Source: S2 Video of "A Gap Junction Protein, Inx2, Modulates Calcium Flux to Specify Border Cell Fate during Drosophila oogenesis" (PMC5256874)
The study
The authors alter the gap junction protein Innexin 2 (Inx2) in the somatic follicle cells that surround the germ line cells of the Drosophila egg chamber, and study cell fate, signalling and membrane uptake using fixed and live tissue.

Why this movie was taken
It is the inx2RNAi half of a dye uptake test; a separate movie shows the control. The genotype is c306-Gal4; UAS-inx2RNAi/UAS-Moesin:GFP, so the RNAi against inx2 and the GFP marker are both driven in the anterior follicle cells. Dissected stage 8 egg chambers were incubated for 2 min in the membrane dye FM4-64, moved to fresh medium and filmed live at the anterior end by confocal microscopy. Red is FM4-64, which labels membranes and any vesicles formed from them; green is Moesin:GFP, which outlines the anterior follicle cells. Left panel: merge; right panel: FM4-64 alone. The caption says an arrow marks appearing vesicles. Frames are 15 s apart; the printed clock runs from 0.0 to 4.0 min. Scale bar 5 µm.

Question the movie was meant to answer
In follicle cells expressing inx2RNAi, do new FM4-64-labelled vesicles appear over time, where, and how often?

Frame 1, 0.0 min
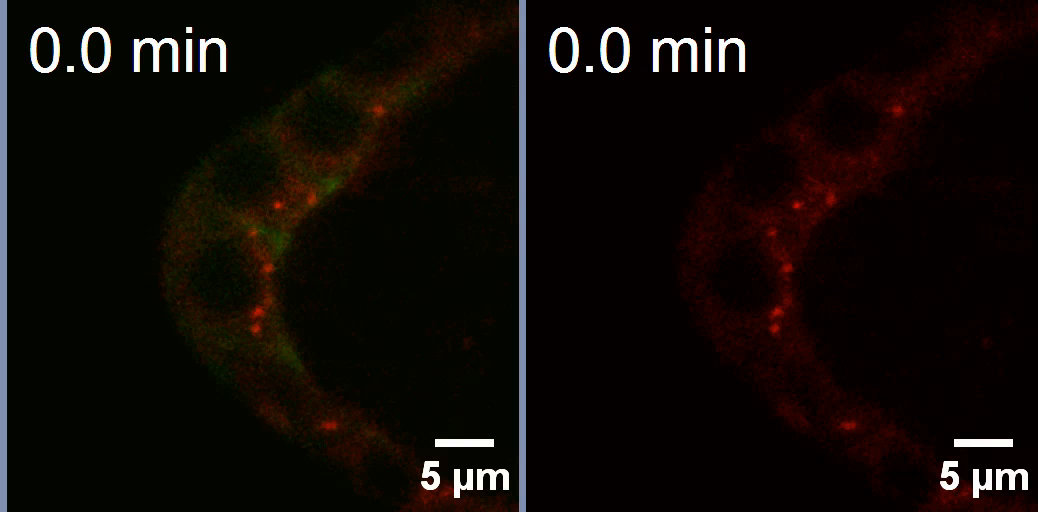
The anterior follicle cells form a single-layered epithelium capping the germ line, with basal surfaces facing outward and apical surfaces against the nurse cells. Gap junctions built from innexins normally let ions and small molecules pass between neighbouring cells. Follicle cells also continually pinch off plasma membrane as endocytic vesicles, which recycle or degrade surface proteins, including signalling receptors. FM4-64 inserts into exposed membrane and is carried inside with it, so new puncta should report recent uptake. Here inx2 RNAi is driven in these cells, and the test is whether uptake continues when Inx2 is reduced; one frame cannot say.

The cells already hold some internalised membrane: about eight FM4-64 puncta, most of them strung along the apical side between the large unstained nuclei and the germ line. They probably formed during the 2 min dye pulse or the transfer before filming, so they are the baseline, not new events. Weaker, diffuse FM4-64 fills the cytoplasm, while the germ line interior is almost unlabelled. Moesin:GFP, which binds cortical actin, is faint but strongest in apical patches and where neighbouring cells meet, which places these puncta within or at the apical edge of the follicle cells. Some could instead be dye trapped in folds of apical membrane; movement would help separate these.

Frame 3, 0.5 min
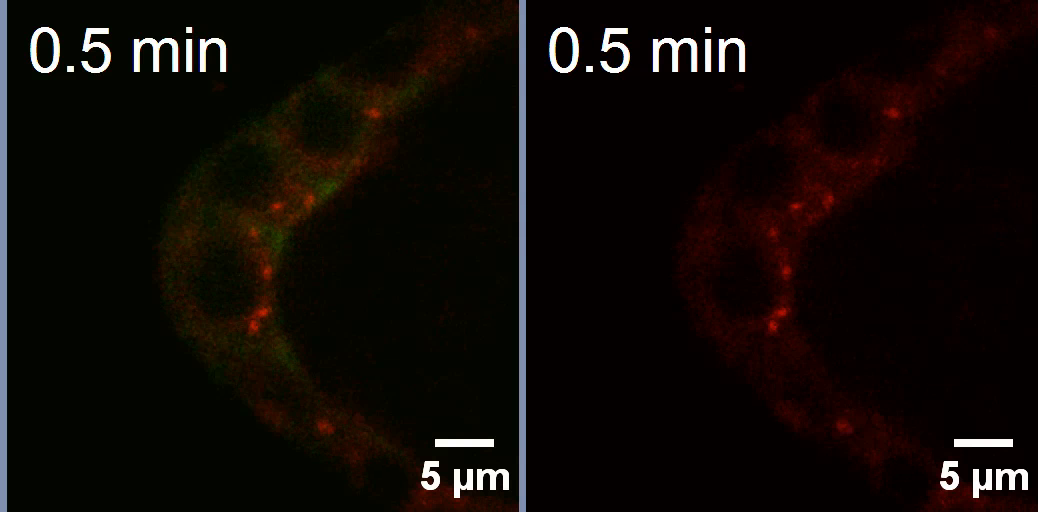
Over this first half minute, the inx2RNAi follicle cells add no clear new vesicle. Each of the roughly eight FM4-64 puncta from the start can still be found, so the internalised membrane persists as discrete compartments, probably endosomes, instead of being quickly recycled or dispersed. A slightly brighter speck in the follicle cells farther from the anterior tip is too weak against the cytoplasmic haze to count as uptake.

Most puncta keep their places relative to the nuclei, apart from a slight drift of the whole tissue. The exception is the close pair apical to the nucleus nearest the tip: its two members change their arrangement by about half a micrometre, more than the drift explains. That suits small vesicles jostling or being moved short distances, and weakly favours them over dye in fixed membrane folds, although a small focus shift could contribute. Thirty seconds is too short to judge how often uptake occurs.

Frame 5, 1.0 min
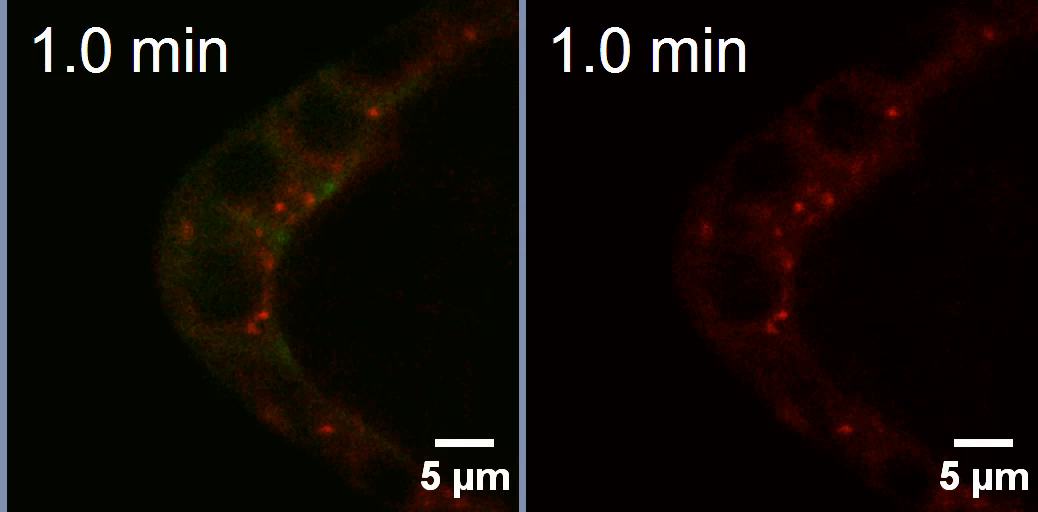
The inx2RNAi follicle cells show their first candidates for uptake, but neither is clearly a new vesicle. The faint speck in the follicle cells farther from the tip, which I discounted at 0.5 min, becomes a distinct punctum at the same place by 0.8 min, where the authors' arrow marks it, and persists at 1.0 min. Its peak rises as it narrows from about 1.2 to 0.9 µm, so its total signal hardly grows. That suits a compartment coming into focus, or loose membrane compacting, better than an endosome filling with dye from the plasma membrane, although slow filling from a very dim start is not excluded.

A second, broader punctum appears by 0.8 min on the basal side of the cells at the tip, beside the nucleus, and also persists. The arrow does not mark it, and an older endosome drifting into the focal plane would look the same. That leaves one or two candidates in the first minute, both uncertain.

The older apical puncta mostly remain, with only submicrometre shifts, so the loaded pool is stable. Whether this rate is low needs the control movie.

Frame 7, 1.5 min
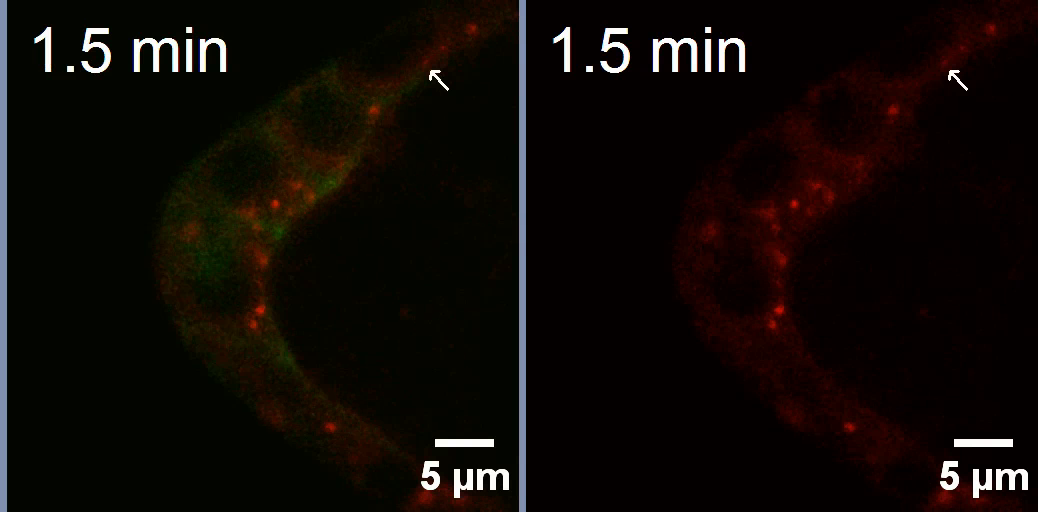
The inx2RNAi follicle cells show more faint FM4-64 specks, now in the thinner cells farther from the tip, but none is yet convincing uptake. The arrow moves at 1.3 min to a dim speck near the punctum the authors marked earlier; a similar speck was there at 0.8 min but not at 1.0 min, so it flickers. By 1.5 min it is still visible, and another lies about 2 µm nearer the tip, where the arrow has moved again. These could be small endosomes that have gathered little membrane, or vesicles slipping through the optical section; both barely exceed the cytoplasmic haze. The first marked punctum keeps sharpening in place.

The apical cluster between the anterior nuclei is reorganising. One older punctum dims while a faint neighbour brightens, and another speck strengthens beside the nucleus nearest the tip. Endosomes moving or exchanging membrane could do this, but so could a focus shift: Moesin:GFP also brightens over that nucleus, suggesting a slightly different optical section. I would therefore not count these as uptake.

The close pair draws together at 1.3 min and parts slightly by 1.5 min, supporting mobile vesicles over fixed folds.

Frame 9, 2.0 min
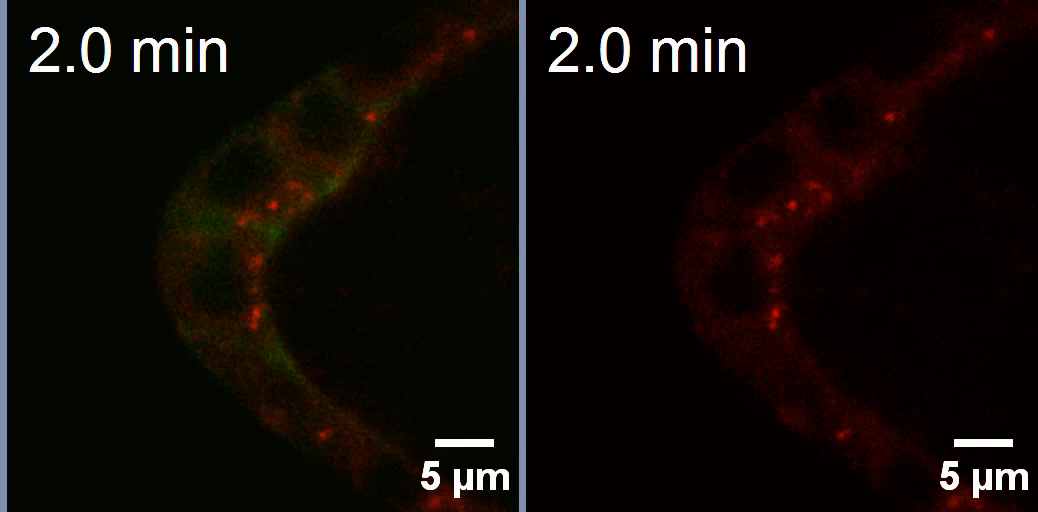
The inx2RNAi follicle cells add no convincing new vesicle in this half minute, and two earlier candidates fade. The dim speck last marked by the authors in the thinner cells farther from the tip no longer stands out from the cytoplasmic haze at 1.8 or 2.0 min; its faint neighbour is barely separable, while the first marked punctum persists. A small vesicle could have fused with another endosome or left the optical section.

The broad basal punctum at the tip also fades by 2.0 min, while Moesin:GFP dims somewhat over the adjacent nucleus. A focus change is therefore likely, and this punctum may be an older endosome passing through the plane.

Older membrane keeps regrouping. Between the anterior nuclei, loose FM4-64 patches condense into one punctum by 2.0 min, and the apical spot that brightened at 1.5 min is stronger still at 1.8 min. The close pair draws nearer again, to about 1 µm, which fits jostling endosomes without clear fusion. Only one candidate, the first marked punctum, has lasted from 0.8 to 2.0 min, so any uptake is sparse.

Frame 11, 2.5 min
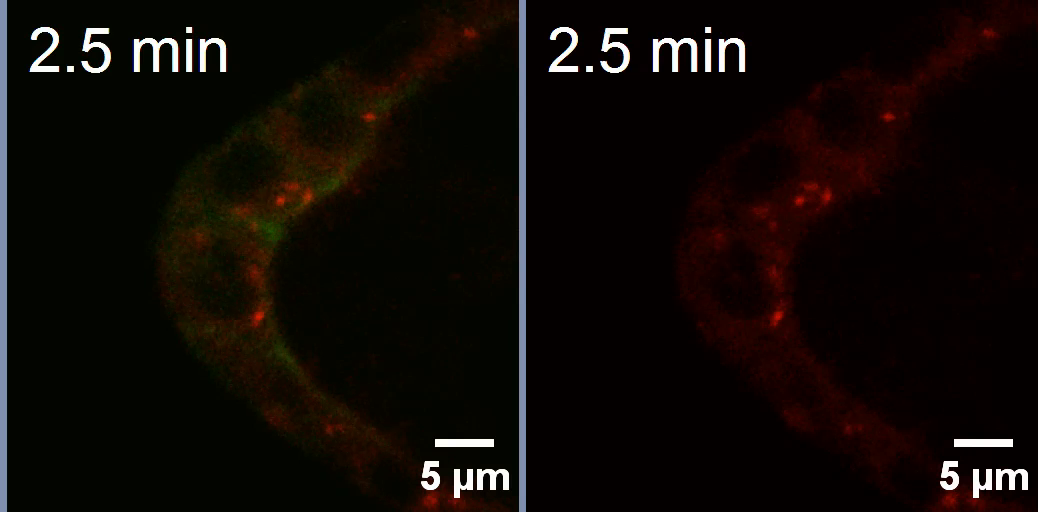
The inx2RNAi follicle cells mainly rearrange membrane they have already taken up, and I see no clear new uptake. Apical to the anterior nuclei, two spots seen apart since 1.5 min are joined by a curved FM4-64 structure at 2.3 min, then separate again by 2.5 min, when the one that had dimmed is the brighter. An older punctum moves about 0.5 µm toward them, leaving three spots around a darker centre, roughly 2.5 µm across overall. These may be neighbouring endosomes exchanging membrane or touching, or bright domains on the rim of one large endosome cut by the optical section. Either fits traffic within the existing pool.

The close pair now appears as one elongated spot, so its members have touched, fused or overlapped; the resolution cannot separate these. The apical punctum above it becomes diffuse, and one in the thinner flank cells dims.

The broad basal spot at the tip faintly returns, supporting movement through the focal plane. A weak speck near the apical Moesin:GFP patch lies where a punctum was present from the start and had faded by 1.8 min, so it is probably that compartment returning to view.

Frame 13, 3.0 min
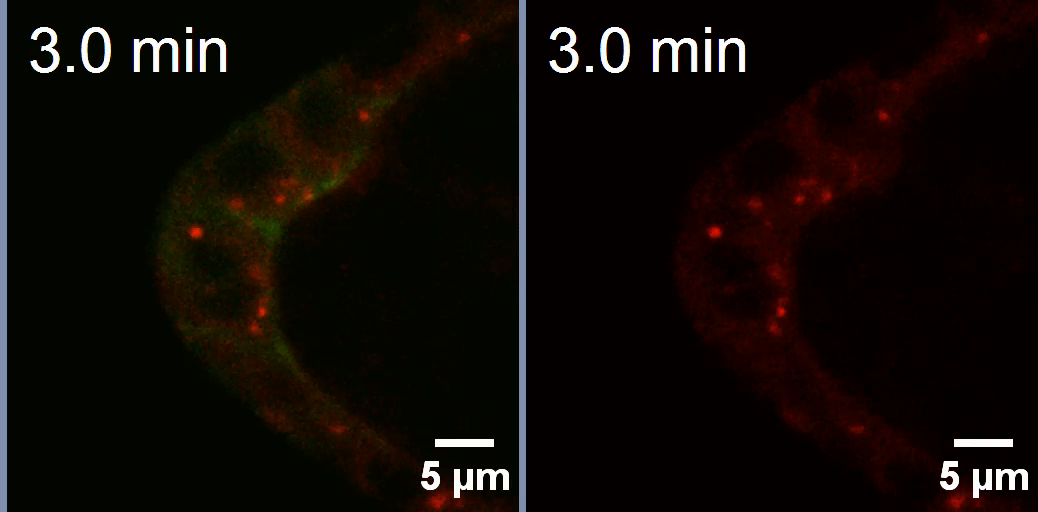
The brightest FM4-64 compartment in the inx2RNAi cells is now the basal one beside the nucleus at the tip, but I would not call it fresh uptake. The faint, broad spot already there at 2.5 min brightens by 2.8 min and tightens into a compact punctum by 3.0 min, with little movement beyond the tissue's drift. Its peak rises about fivefold while its width shrinks from about 1.3 to 0.9 µm, as expected of an existing endosome coming into focus; its total signal also roughly doubles, so some gain of membrane by fusion is possible. The apical puncta need not brighten with it, since compartments at other depths would enter and leave the plane at different times.

On the apical side, the close pair separates again to about 1.6 µm, so its members had probably only touched or overlapped, not fused. The three-spot cluster loses its outline as one spot turns diffuse, which favours separate endosomes over one large one. A streak between the anterior nuclei condenses into a punctum, probably older membrane regrouping. The pool remains mobile, with no clear new vesicle.

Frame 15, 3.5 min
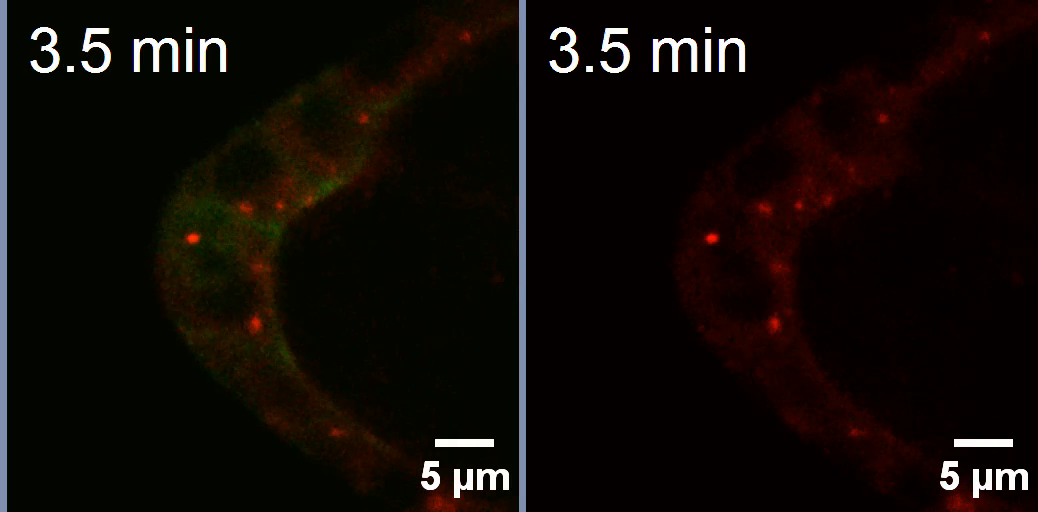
The inx2RNAi follicle cells again shuffle their existing endosomes, and I see no convincing new vesicle. On the apical side, the close pair has come back together: its members nearly overlap by 3.3 min and form one slightly elongated spot by 3.5 min. Because they separated after a similar meeting at 2.5 min, this is probably another brief contact or tethering, although fusion remains possible. Their combined signal falls by about a fifth at 3.5 min, so one member may instead be leaving the optical section.

The punctum between the anterior nuclei brightens and elongates, closing the gap to its nearest apical neighbour from about 3.9 to 2.8 µm, more than the tissue drift, which suits a transported endosome. Another apical spot, diffuse earlier, sharpens, while a neighbour in the former three-spot cluster dims.

The basal punctum stays compact and bright through this half minute, which does not show when it was taken up. Moesin:GFP strengthens over part of the adjacent nucleus, suggesting a changed optical section, so I would not read these brightness changes as uptake. A faint speck beside the nucleus of a flank cell, first discernible at 3.0 min, strengthens slightly but remains close to the haze.

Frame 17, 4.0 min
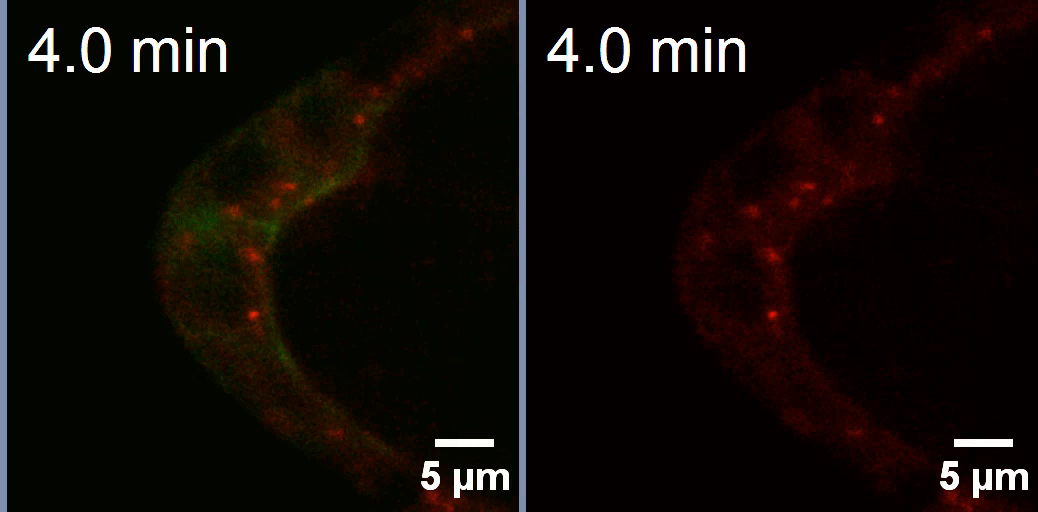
The inx2RNAi follicle cells end with rearrangement of older membrane and one weak late candidate for uptake. The FM4-64 punctum that becomes distinct by 3.8 min in the apical cluster, nearly 2 µm from its nearest neighbour, lies where the third spot of that cluster was seen from 1.5 to 3.0 min before it turned diffuse. It is therefore probably the same endosome returning to focus or regathering membrane. The late candidate is the faint speck beside the nucleus of a flank cell, which has strengthened gradually since 3.0 min and is clearer at 4.0 min. It is too dim to separate filling with dye from entry into the plane. Other dim specks farther along the flank appear only at 4.0 min.

The basal punctum dims by 3.8 min and leaves only a diffuse patch by 4.0 min, so it probably left the focal plane; FM4-64 and Moesin:GFP haze over the adjacent nucleus is now about as strong as at any time in the movie, as if the section has shifted. An old apical punctum beside that nucleus brightens. The former pair is one compact spot with less signal than the two had together, favouring loss of one member from view over complete fusion.

Overall the bright pool is little larger than at the start, eight puncta then and about nine now, and no punctum is clearly newborn. Only the control can show whether reduced Inx2 slowed uptake.

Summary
The anterior follicle cells form an epithelium over the germ line and carry plasma membrane inward by endocytosis; FM4-64 marks that membrane. Here Inx2, a gap junction protein, is targeted by RNAi. At 0.0 min the cells already held about eight bright puncta, mostly between their nuclei and the apical surface, probably endosomes loaded before filming. At 4.0 min there were about nine. A punctum in the thinner flank cells became distinct by 0.8 min and lasted to 4.0 min, but a faint blur lay there earlier and it sharpened without much gain in total signal. Dimmer specks nearby at 1.3–1.5 min did not last.

Otherwise the cells mainly rearranged existing compartments: apical puncta regrouped, and one close pair met and separated repeatedly. A basal punctum beside the tip nucleus came and went, compact at 3.0 min and diffuse by 4.0 min, probably by crossing the optical section. An apical spot distinct at 3.8 min reoccupied the place of one seen from 1.5 to 3.0 min. A faint flank speck strengthened from 3.0 to 4.0 min. The pool was mobile, with few or no proven additions.

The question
Partly answered. The authors' arrow marks three sites in the inx2RNAi follicle cells, at 0.8, 1.3 and 1.5 min, all in the thin flank cells. Only the first lasts, and it is the strongest candidate, though faintly present before it was marked. The faint late flank speck is a possible second. That gives at most one or two lasting candidates in 4 min, and perhaps none formed anew from the plasma membrane, because focus changes during the movie and a single plane cannot separate entry into focus from uptake.

In the control movie the arrow marks five sites, between 0.8 and 2.0 min, most beside or on puncta already there. The control also shows about twice as many bright puncta by the same measure (about 19 against 9 on average), a difference already present at its first frame. This agrees with less dye taken up before filming when Inx2 is reduced, but it is one egg chamber each and depth, dye loading and settings may differ. A faster rate of new vesicles in the control during filming is not established: neither pool grows clearly over 4 min.

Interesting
1. The loaded puncta lie mostly on the apical side, facing the germ line, in this movie and in the control. This could mean that apical uptake dominates, or that endosomes gather there after entering elsewhere. Inx2 itself is known to sit apico-laterally and apically, between follicle cells and germ line [PMC2631599]. I am fairly sure of the bias, but not of its cause. Volume imaging during the dye pulse, with Rab5 and Rab11 markers and polarity markers, would separate these.

2. The apical pair repeatedly met and parted: one elongated spot at 2.5 min, about 1.6 µm apart at 3.0 min, together at 3.5 min and one spot at 4.0 min. This suggests transient tethering. Because the final spot carries about a quarter less signal than the pair did, one member may have left the plane rather than fused. I am moderately sure of the meetings and unsure of the ending. Faster volume imaging with tagged endosomes, with and without microtubule disruption, could test it.

3. FM4-64 shows no sharp cell outlines, only puncta and cytoplasmic haze, and the control looks similar, so this is not an effect of the RNAi. Little dye may have remained at the surface after washing, which would limit later uptake in both genotypes and make the 2 min pulse the more informative period. I am fairly sure of the pattern and unsure of this explanation. Measuring surface dye in control and RNAi cells, or imaging with dye kept in the medium, would test it.

